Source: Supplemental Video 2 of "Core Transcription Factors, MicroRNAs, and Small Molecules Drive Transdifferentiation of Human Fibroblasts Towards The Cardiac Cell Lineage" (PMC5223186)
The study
The authors try to convert cultured human dermal fibroblasts directly into cardiomyocyte-like cells. They use doxycycline-induced expression of five cardiac transcription factors (GATA4, TBX5, MEF2C, MYOCD, NKX2-5) plus transfected microRNAs miR-1 and miR-133a, and test added small molecules and growth factors.

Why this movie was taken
It is part of the calcium characterisation of the treated cells. They carry the calcium sensor GCaMP3 (green, brighter when cytoplasmic calcium rises) under the cardiac TNNT2 promoter, so only cells with that promoter active should express it. Widefield fluorescence, single green channel, single field, cells in Tyrode's solution at 37 °C. Drops are added directly to the dish: Tyrode's (mechanical control) at 120 s and 240 s, epinephrine (100 µM) at 180 s and 280 s. Playback is 10x accelerated. No clock or scale bar is visible in the two frames checked; frame interval, total duration and scale are not stated.

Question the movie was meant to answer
Does GCaMP3 fluorescence in these cells change during the recording, in which cells, when and by how much, and do the cells move?

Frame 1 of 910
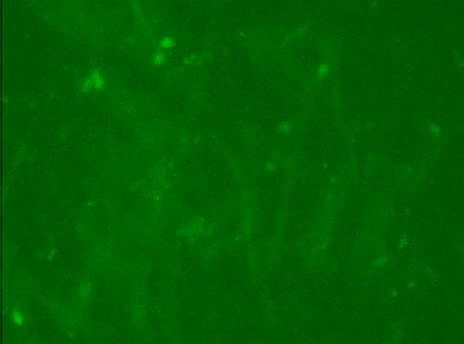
These are human dermal fibroblasts pushed towards a cardiac identity by five transcription factors plus miR-1 and miR-133a. A cell makes the GCaMP3 sensor only if its TNNT2 promoter is active, so its brightness reflects both how much sensor it holds and how much free calcium is in its cytoplasm. In mature cardiomyocytes, depolarisation opens L-type calcium channels, the entering calcium triggers ryanodine receptors to empty the sarcoplasmic reticulum, and SERCA refills it. Epinephrine strengthens this cycle through beta-receptors, cAMP and PKA. Non-cardiac cells can also respond, because alpha-1 receptors release stored calcium through IP3, and fluid shear alone can raise calcium. The Tyrode's drops are there to test for that mechanical effect.

Before any drop, most of the culture is dim: long, faint, roughly parallel streaks suggest spread, fibroblast-like cells with little sensor, low calcium or simply autofluorescence. A few compact bodies are clearly brighter, including a close pair and a nearby clump. They may be strongly expressing cells, but rounded, stressed or dying cells and autofluorescent debris could look the same. One frame cannot separate high expression from high calcium, and no striations or contractile organisation can be resolved, so this serves only as a baseline.

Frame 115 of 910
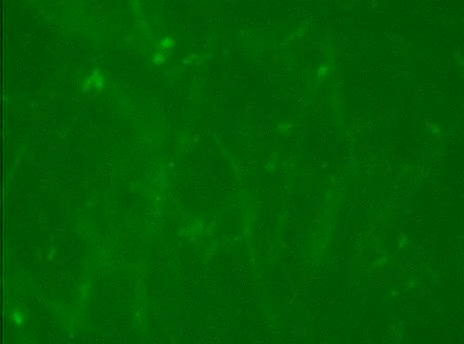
The culture is at rest: no cell shows a sustained calcium rise, and none visibly shortens or shifts. The close pair, the neighbouring clump and the other compact bodies keep nearly the same brightness, shape and position. Steady signal fits a stable sensor load at constant calcium, but also autofluorescence or dying cells, so these bodies remain ambiguous. The faint elongated cells also stay in place. Their slightly clearer outlines do not amount to a calcium response, and the slight fading of some bright bodies is probably bleaching rather than falling calcium.

If the movie runs somewhat beyond the last drop, this interval probably precedes the first Tyrode's addition, making it the unstimulated baseline. Spontaneously active cardiomyocytes would give repeated transients with contraction, and neither appears here. However, single beats lasting about a second could fall between the moments compared. Quiet cells could still hold releasable calcium stores, which the later drops may reveal.

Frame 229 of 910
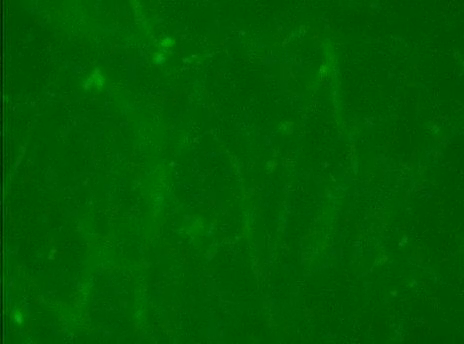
One elongated cell, beside the compact bright body on the upper right, now raises its cytoplasmic calcium. It stays faint for most of the interval, then its upper part brightens, and the signal next becomes clear along its narrow process. This order could mean calcium spreading down the cell, but a small focus change may contribute to the sharper outline. The brightening is too quick for new GCaMP3 synthesis, so this cell, at least, was not merely autofluorescent: it held working sensor at low calcium.

The compact bodies stay level or fade slightly, so brightness at rest does not predict responsiveness. Other elongated cells change little, arguing against a culture-wide stimulus. If the recording ends shortly after the last drop, this rise precedes all additions and is spontaneous, though the missing clock leaves the first Tyrode's drop possible. The persisting signal, without clear shortening, suggests slow store release or calcium entry, such as IP3-driven release, rather than a beat, but cannot distinguish the source.

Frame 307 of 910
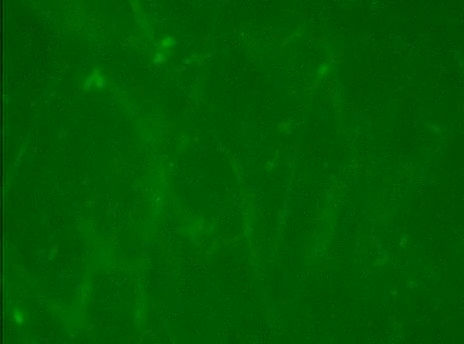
The elongated cell completes a calcium transient, and the rise travels along it as a wave. The upper part is already dimming when the far tip reaches its peak just after the previous frame; the tip then fades gradually, and the whole cell is nearly back to its faint resting state. This top-to-tip order, with neighbouring cells unchanged, makes the focus shift considered earlier unlikely. The tip could also be a second cell receiving the signal through gap junctions.

Such a wave probably spreads as released calcium triggers IP3 or ryanodine receptors further along, while SERCA and plasma-membrane pumps clear the cytoplasm behind it. If the recording includes the 280 s drop and frames are evenly spaced, the decline takes at least about 15 s, far slower than a cardiac beat. No shortening accompanies it. The compact bodies and other cells stay essentially unchanged, so this is one cell's event, not a culture-wide response, and probably still spontaneous.

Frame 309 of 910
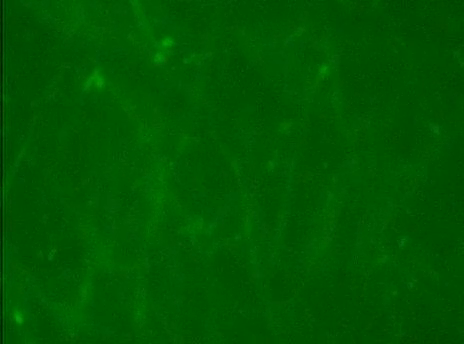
The culture stays at rest: no cell starts a new calcium rise, and none shortens or shifts. The elongated cell that carried the wave remains near its faint resting level, so its pumps have probably returned cytoplasmic calcium to baseline, with no sign of a second release. The whole field, including areas without cells, brightens very slightly and then drops to a dimmer level, so the softer look of the broad, dim cells toward the lower right is a change of light rather than falling calcium.

At about 0.4 s per frame this light change comes near 123 s, so it may mark the first Tyrode's drop being added. These two frames span only about a second. That is long enough to catch part of a fast cardiac-type transient, and none appears, but too short to judge the response to a drop. The compact bodies hold their brightness and position, which still does not separate stable sensor from autofluorescence or dying cells.

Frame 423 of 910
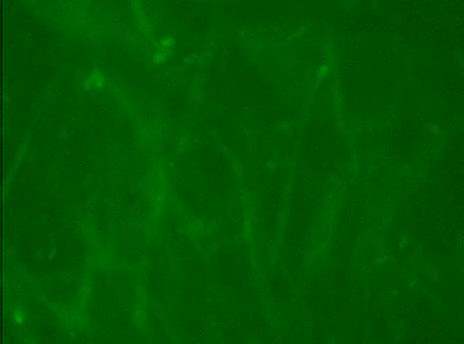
No cell produces a distinct calcium transient, and the cell that carried the earlier wave does not fire again. Its outline strengthens slightly, but so do those of nearly all the elongated cells, gradually and together, while the compact bodies soften and dim. Opposite changes in structures probably lying at different heights fit slow focus drift better than a shared calcium rise, although a small, slow rise in the cell layer cannot be excluded. Drift probably also contributes to the fading of the compact bodies, which may be rounded cells or debris above the spread layer.

If the light change just before this interval marks the first Tyrode's drop, as its timing near 120 s suggests, the culture has now been watched for about 45 s after it. This fluid disturbance then did not open enough mechanosensitive channels or release enough stored calcium to produce a clear transient. Weak responses could be missed. The cells stay attached and in place, with no visible shortening.

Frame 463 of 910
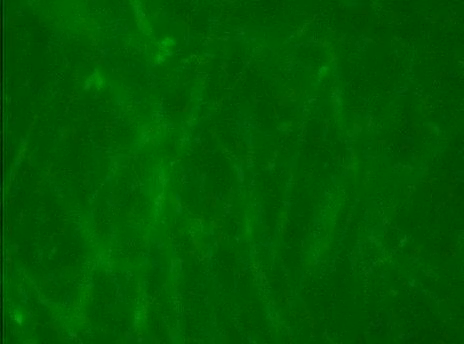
The culture is disturbed at the very end of a quiet interval, probably by the first epinephrine drop, and no clear calcium transient has started yet. In the last frames the whole field brightens slightly, including places without cells, while the compact bodies soften. Elongated cells in the centre and lower left look clearer together, with processes that were barely visible before. A drop that changes the light path and focus can produce this, because cells at another height come into view as the compact bodies blur.

The timing supports it: this disturbance follows the light change near frame 308 by about 155 frames, and at 0.4 s per frame that is the 60 s planned between the first Tyrode's drop and epinephrine. A small, early calcium rise may be mixed in, and alpha-1 receptors could supply it by releasing stored calcium through IP3, but the cell-specific gain is too small and too uniform to show that here. No cell visibly shortens.

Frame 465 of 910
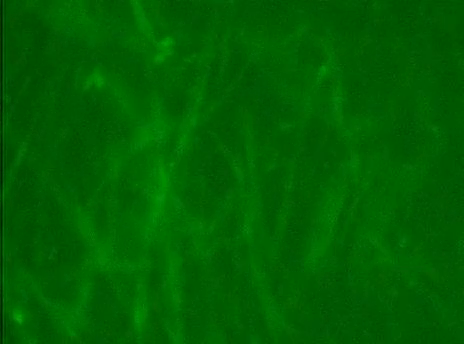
The disturbance peaks, so the cells' own calcium cannot yet be read reliably. The whole field brightens by about a tenth in this single step, in cell-free areas as much as over cells, which is stray light or scattering rather than sensor signal. Fine processes near the top centre and the branching cell below the clump emerge together as the compact bodies soften, as expected if a drop entering the dish shifts the focus toward another part of the layer.

Part of the gain may still be calcium, because the elongated cells in the centre and lower left brighten more than the background around them. Store release through IP3 could act this quickly. However, there is no travelling front and no cell stands out from its neighbours, so the simultaneous appearance is weak evidence for a response. If this is the epinephrine drop, agonist is only now reaching the layer, and fluid shear acts at the same moment. No cell shortens.

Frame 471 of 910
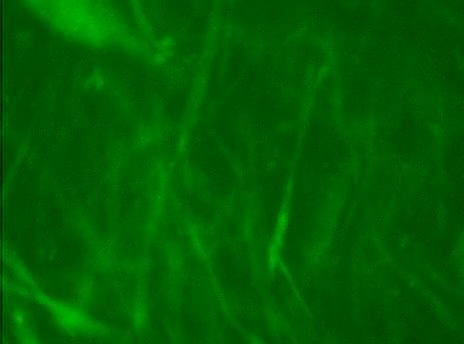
Individual cells now fire strong calcium transients, the first clear multicellular response. A broad cell near the clump and a spindle cell at the lower left rise first, within one or two seconds of the disturbance. A slender cell below the upper-right compact body follows: its lower end and a side process light up, then the signal strengthens upward. It showed no rise during the earlier wave, which ran along the kinked cell beside its upper end. Another thin process brightens last.

The field light has mostly fallen back, and several profiles that appeared together during the disturbance are fading or softening, whereas these new rises keep growing. They are staggered and cell-specific, as expected if cells differ in agonist arrival, receptor number or IP3-release threshold. At about 0.4 s per frame they come near 187 s, just after the planned epinephrine. The probable first Tyrode's drop drew no such response, which favours the drug over shear, though the drops may have differed in force. Sensor-bearing neighbours that stay dim may lack receptors or filled stores. No cell visibly shortens, so this is calcium signalling without demonstrated contraction.

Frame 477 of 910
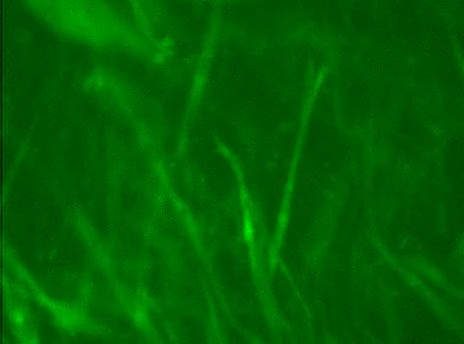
More sensor-bearing cells join the calcium response, each on its own schedule. A previously faint spindle cell in the centre rises first in a compact zone near its middle, probably the thick cell body. The signal then extends down one arm and later along the whole upper process to its tip. This suggests release starting in the store-rich perinuclear region and propagating both ways through IP3 or ryanodine receptors, although video compression may make the steps look more abrupt than they are.

The slender cell beside it completes its upward wave: the shaft brightens to its forked top while the lower end dims, as expected if SERCA and membrane pumps are clearing calcium behind the front. A long diagonal cell to the left and cells at the lower right also brighten, more weakly.

This staggered recruitment supports agonist-driven signalling, probably by epinephrine if the recording lasts about 360 s, but does not exclude delayed shear responses or coupling. No cell visibly shortens.

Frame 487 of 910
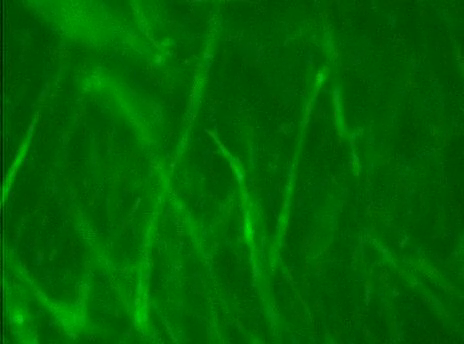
Calcium waves now run through three more elongated cells, in different directions. In the slender cell at the left edge, the rise enters from the lower end and travels up the shaft, then holds. The long cell above the centre brightens downward past the diagonal cell to its lower end, although two cells end to end could look the same. A kinked cell next to the slender cell's forked top lights up near its bend, then along both arms. This cell carried the earlier wave, which started at its top, so its starting point is not fixed.

These opposing directions argue against a single front sweeping the culture. Each cell probably starts where its own stores or receptors reach threshold, then propagates by IP3- or ryanodine-receptor release. The kinked cell fires just after the neighbouring fork brightens, so local transfer through gap junctions or released ATP is possible.

The broad cell near the clump dims as calcium is probably cleared, while the central spindle stays high. At about 0.4 s per frame, this is roughly 10 s after the disturbance that probably marks epinephrine. The waves last seconds, unlike cardiac beats, and no individual cell clearly shortens.

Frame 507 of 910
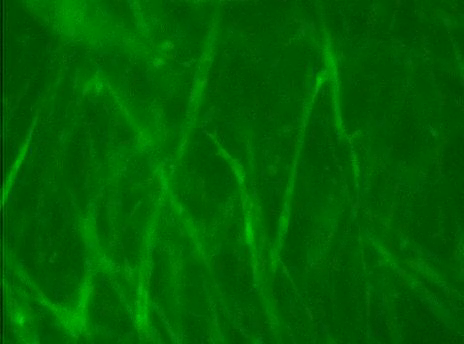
Recruitment slows, and calcium stays high in cells that have already fired. The kinked cell completes its rise: the arm beside the slender cell's fork strengthens early in the interval, then the far process becomes clearer toward its tip, extending the two-way spread seen before. A branched cell at the lower left brightens more gradually along its upper arm and the branch below, probably a late responder.

The central spindle and the slender cell keep most of their signal. At about 0.4 s per frame, the spindle has stayed high for roughly 12 s, so calcium entry or continuing IP3-driven release probably balances SERCA and membrane-pump clearance. A cardiac beat would normally have relaxed within about a second. The broad cell near the clump keeps dimming, consistent with clearance.

The cell layer also starts to move. Compact bodies in the upper field shift slowly toward the lower field, farther than those below, so the layer shortens by somewhat under 1% along that axis. Stage drift would move everything equally. A slow, actomyosin-driven tightening of the sheet after the calcium rise is more likely, though movement in depth could contribute. It is a gradual pull, not a twitch, and no single cell can be credited with it.

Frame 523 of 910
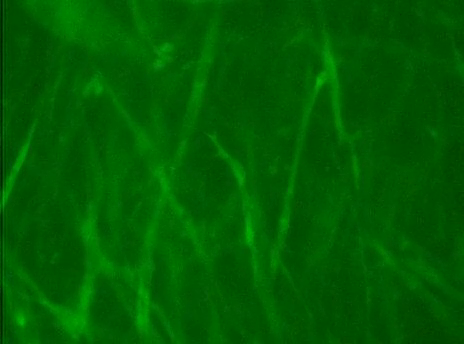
The calcium response moves from recruitment into a slow, uneven decline: no new cell clearly fires, and some that fired earlier begin to recover. The long cell above the centre dims gradually along its shaft, probably because SERCA and plasma-membrane pumps now outpace release and entry. The central spindle, the left-edge cell and the kinked cell keep most of their signal, while the slender cell weakens only slightly. At about 0.4 s per frame, the spindle has now stayed high for roughly 18 s, which favours continued IP3 signalling or calcium entry over a cardiac-type transient. The branched lower-left cell shows no further clear rise. Slight changes of focus, seen as the clump sharpens, add some uncertainty.

Meanwhile the layer keeps tightening. Bodies in the upper field move on toward the lower field, those at the lower left also move inward, and the spacing along the cells' long direction is now about 1.5% shorter than at rest. Tightening that grows while calcium already falls fits a slow contractile system, such as myosin activated through myosin light-chain kinase or Rho in fibroblast-like cells, rather than a cardiac twitch, in which force follows each calcium transient closely. The frames do not show which cells pull.

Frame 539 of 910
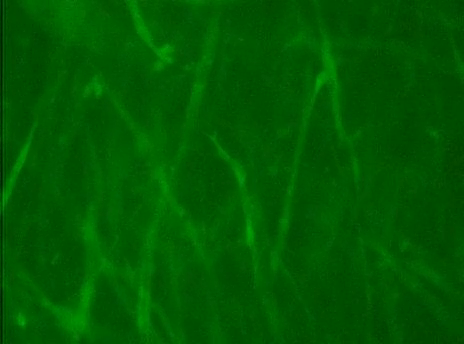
The decline deepens at the lower left, but recruitment has not ended: one more cell, between the top edge and a compact body of the close pair, raises its calcium. Its shaft is faint at first. The middle and lower part then brighten and join up with that body, and within a few frames the signal extends up to the top edge and stays high. Release probably starts in the thicker part of the shaft and spreads outward. At about 0.4 s per frame, this cell fires some 26 s after the probable epinephrine drop, perhaps because of slower agonist arrival, a higher IP3-release threshold or a signal from a neighbour.

The long cell above the centre and the branched lower-left cells keep dimming, including the bridge between them, as expected if SERCA and membrane pumps are clearing calcium, though focus drift may contribute. The central spindle, left-edge and kinked cells still hold more signal, so recovery is set cell by cell. The layer tightens a little further, with upper bodies again moving more than lower ones, so the late responder fires in a sheet that is already under changing tension. Stretch-activated calcium entry is therefore another possible trigger, not tested here.

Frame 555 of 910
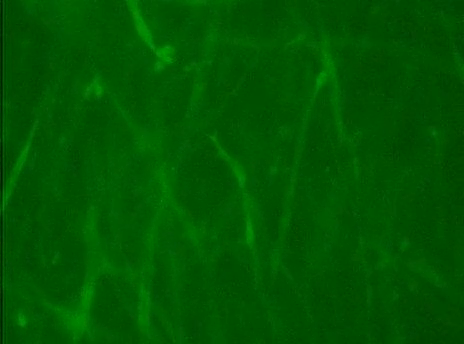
Calcium recovery now spreads to most responders, and no new cell fires. The long cell above the centre, the slender cell and the far process of the kinked cell dim gradually, as do the lower-left branched cells. This smooth decline suggests that SERCA and plasma-membrane pumps are outpacing falling IP3-driven release and calcium entry, perhaps as receptors desensitise or stores run down. Focus drift may contribute, because the clump's compact bodies sharpen while the broad cells blur.

The late-firing cell from the top edge stays bright. The central spindle holds its signal around the body and upper arm while its lower process fades, so release or entry may persist longest near its main stores, although a thin process also drops out of focus easily. At about 0.4 s per frame, the spindle has stayed high for roughly 30 s, and this decline precedes the planned 240 s Tyrode's drop.

Some processes look shorter only because their ends fade. The layer itself, however, is near its tightest, about 2% shorter along the cells' long direction than at rest, and its movement is slowing. Peak tightening thus comes well after peak calcium, as expected of slow myosin-based tension rather than cardiac shortening.

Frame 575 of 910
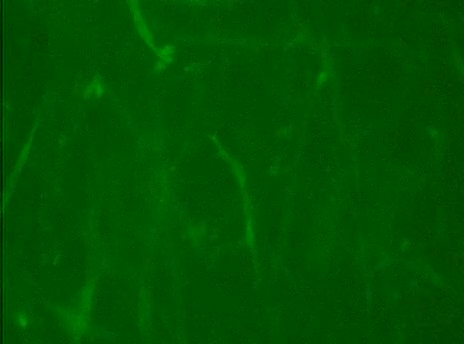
The first wave of calcium responses is now ending in most cells, and no new cell fires. The slender cell and the neighbouring kinked cell fade steadily along their whole lengths, almost to the resting background, while the compact body between them stays visible. The long cell above the centre and the upper arm and bridge of the lower-left branched cells also nearly disappear. SERCA and plasma-membrane pumps have probably returned calcium close to baseline as IP3 production or entry wanes. Focus drift could still contribute, but the central spindle and the compact bodies stay well defined, so it is unlikely to explain all of this selective fading.

The late-firing cell from the top edge remains bright. The spindle dims gradually, and at about 0.4 s per frame it has been raised for roughly 40 s, consistent with continuing calcium entry or weak clearance. The culture is returning to rest before the planned 240 s Tyrode's drop, making that control easier to read.

The layer does not relax in step: its compact bodies stay displaced, still about 2% closer together along the cells' long direction, although most cells have lost their calcium signal. Myosin tension can outlast calcium when its light chains stay phosphorylated, for example through Rho kinase, but that is a guess here.

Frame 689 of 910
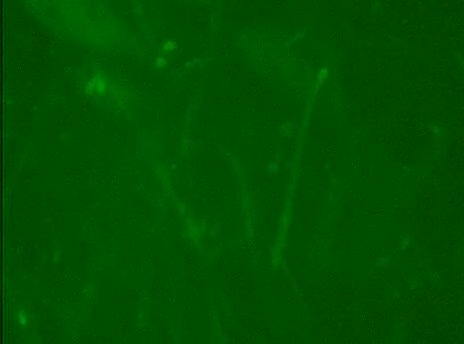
The first calcium response ends, then a second, sparser round begins. The late-firing cell, the central spindle and the left-edge cell fade close to background by about frame 632, so their pumps could still clear calcium and the long plateau was not permanent overload. Around frames 635–640 the slender cell below the upper-right compact body fires again, first in its lower end and side process, and the signal reaches its upper end near frame 659. The same wave took about 8 frames in the first round and now takes about 22, as expected if stores are only partly refilled or release sites less excitable. The broad cell near the clump fires again by about frame 647, the lower-left spindle weakly, and another broad cell beside the upper-right compact body near frame 670. A diagonal cell follows, strengthening first along its lower half, and the spindle faintly reappears.

Small steps in field light at frames 601–613, near 240 s at about 0.4 s per frame, probably mark the second Tyrode's drop. The new rises start some 10 s later and precede the planned second epinephrine, so shear, redistributed agonist or spontaneous oscillation could explain them. This weakens any claim of epinephrine specificity. Meanwhile the layer relaxes: the displaced bodies move back about halfway, even as calcium rises again in single cells.

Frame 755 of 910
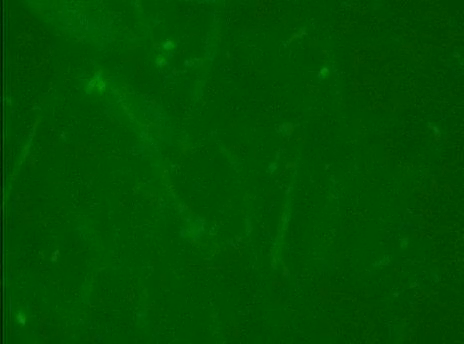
The second round of calcium signalling peaks and then subsides. The central spindle strengthens and the long cell above the centre reappears, while the diagonal cell's rise, first strongest in its lower half, now fills its upper shaft toward the clump, as expected of spreading store release. The left-edge cell turns from almost invisible to bright by frame 711, again from its lower end upward, and a dim cell at the lower left follows weakly near frame 720. All then fade gradually, and the cell below the upper-right compact body keeps signal longest in its lower shaft.

Repeat firing shows that these cells can refill their stores. Their rises are only about 15–45% of those in the first round. The spindle and left-edge cell also lose half their signal sooner, in about 15 s instead of about 24 s, though the slender cell does not. Desensitised receptors or partly refilled stores could explain the smaller responses.

At about 0.4 s per frame, the planned second epinephrine falls near frame 700, close to the left-edge cell's rise, but most of this round began earlier, and no light or focus disturbance like those around the earlier drops appears there. The trigger remains unresolved. The layer continues to relax slowly, without any new tightening.

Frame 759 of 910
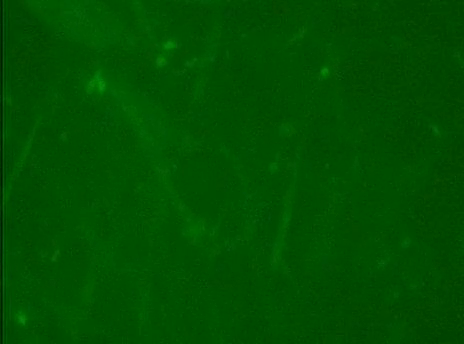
The culture keeps settling after its second round of calcium signalling, and no cell fires. The long cell below the upper-right compact body still holds some signal in its lower shaft. The left-edge cell remains visible but slightly dimmer, while the central spindle's upper arm sinks further towards the background. This fits SERCA and membrane pumps finishing their clearance, though the losses are barely larger than the noise between frames.

The whole field, including areas without cells, lifts by about a tenth for one moment and falls back, while the compact bodies briefly lose contrast, so this is not calcium. It closely resembles the flash seen just before the main response and may mark another drop entering the dish. At about 0.4 s per frame it comes near 303 s. That would be some 20 s later than planned for the second epinephrine, so its identity is uncertain.

This interval covers under two seconds. That is long enough to catch part of a cardiac-type beat, and none appears, but too short to judge any response to a drop. The layer does not move.

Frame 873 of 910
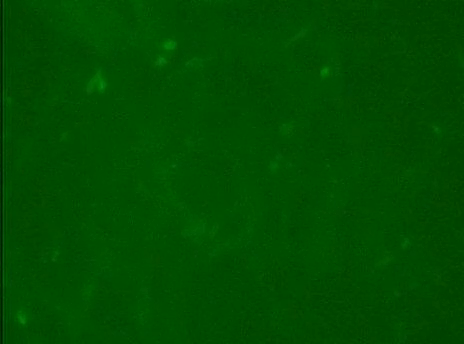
The second round of calcium signalling ends, and only faint, scattered rises follow. The left-edge cell and the diagonal cell beside the clump sink into the background first, both nearly gone by about frames 800–815. The long cell below the upper-right compact body fades last, its lower shaft lingering until about frame 835. SERCA and plasma-membrane pumps have probably outpaced waning release or entry, at a rate set by each cell. The clump and the close pair stay nearly level, so neither focus drift nor uniform bleaching readily explains this selective loss.

The broad cell near the clump is not silent. One part of it brightens weakly around frames 800–815, and a neighbouring part around frames 853–870, as if a small release spread slowly or recurred. A dim cell at the left also rises slightly near frame 805. These signals are a small fraction of the first response and cannot be tied to any one stimulus.

Clearance takes roughly 15 to 30 s, much slower than cardiac relaxation. No broad new response follows the flash near frame 757, so if it was the second epinephrine, desensitised receptors or incompletely refilled stores could explain the silence. The compact bodies have shown no clear transient in either round, making autofluorescent debris or dying cells more likely. The layer shows no new tightening.

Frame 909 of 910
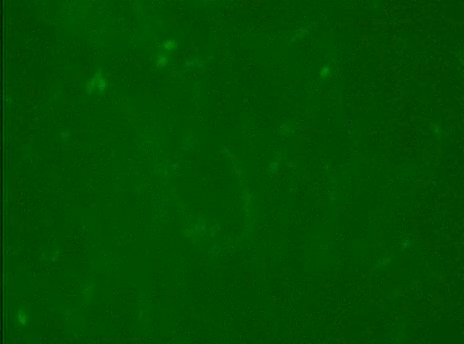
The culture stays near rest until the last moments, when the central spindle cell begins a third, weak calcium rise. The signal appears first low along its upper arm around frame 903, then climbs the thin, curved arm until it stands out at frame 909. This takes several frames and follows the same upward order as in the first round. The compact bodies hold their brightness and the small lift in field light comes earlier, so neither illumination nor a single video refresh explains it. The movie ends before the rise peaks. The broad cell near the clump loses part of its faint, late signal over the same interval.

The spindle has therefore refilled its stores again, at least in part. At about 0.4 s per frame, this comes some 80 s after the planned second epinephrine, or 60 s after the flash near frame 757, so a slow IP3-driven oscillation or spontaneous release fits better than a direct response to that drop. No cell visibly shortens, and the layer stays slightly displaced from where it started. The movie therefore ends with irregular, slow calcium signals in some elongated cells, but without rhythmic beating or a clear epinephrine-specific response.

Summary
The movie shows slow, irregular calcium signalling in elongated GCaMP3-bearing cells, probably fed by internal stores and calcium entry and ended by pumps. Field-wide light changes near frames 308, 461–465, 601–613 and 757 probably mark the drops. The first three fit the planned 120, 180 and 240 s at about 0.4 s per frame (roughly 365 s in total). The fourth comes near 303 s rather than 280 s, so the second epinephrine is uncertain.

The kinked cell carried one wave at frames 199–300, before any drop. The first Tyrode's drop drew no clear transient. The main response began at frames 467–471, a few seconds after the first epinephrine. Cells then joined at different moments, with waves in different directions, one as late as frame 529. Most had recovered by frames 575–610.

A weaker second round began near frame 637, some 10 s after the second Tyrode's drop, and was mostly over by frame 835. Faint rises followed in the broad cell (800–815 and 853–870) and the spindle (from 903). The compact bodies never showed a clear transient.

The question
Largely answered. In the main response, signal above the field background rises about 2.5- to 5-fold in the elongated cells measured, peaking mostly at frames 475–491 and halving in about 20–28 s. Second-round rises are about 15–45% as large. Compare frames 423, 487 and 575.

The main response fits the first epinephrine. Specificity is not shown: one wave precedes all drops, the second round starts before the planned second epinephrine, and no broad response follows the flash at 757. In the paper's unstimulated movie, cells also fire repeatedly by themselves, about every 80–85 frames.

The cells do move, slowly. The layer tightens by about 2% along the cells' long direction and 0.7% across, from about frame 490 to 555–600, then partly relaxes. I saw no beating and could not assign shortening to a single cell.

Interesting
1. Waves start at different places in different cells, and in the kinked cell at its top the first time and at its bend the second. The slender cell's wave took about 8 frames in the first round and 22 in the second. This suggests local, regenerative store release with changing excitability rather than excitation of the whole membrane. Moderately sure; the IP3 route is a guess. Test with faster confocal imaging, IP3- or ryanodine-receptor blockers, and separate alpha- and beta-blockers.

2. The tightening peaks well after calcium and outlasts it. Bodies in the upper field move farther than those below, so stage drift alone cannot explain it, and bodies in the unstimulated movie stay in place apart from the firing cell itself. Slow myosin tension is likely; cultured myofibroblasts are known to combine Rho-driven isometric contraction with small contractions tied to calcium oscillations (PMC3653915). Moderate confidence, since tilt or movement in depth could contribute. Test with beads on the glass, traction-force imaging, and myosin or Rho-kinase inhibitors.

3. Several cells fire again but more weakly, and the spindle and left-edge cell also recover sooner. Receptor desensitisation or partly refilled stores could explain this. Repeat firing is clear; the cause is uncertain. Test by varying the interval between doses, measuring store calcium and adding Tyrode's-only controls.

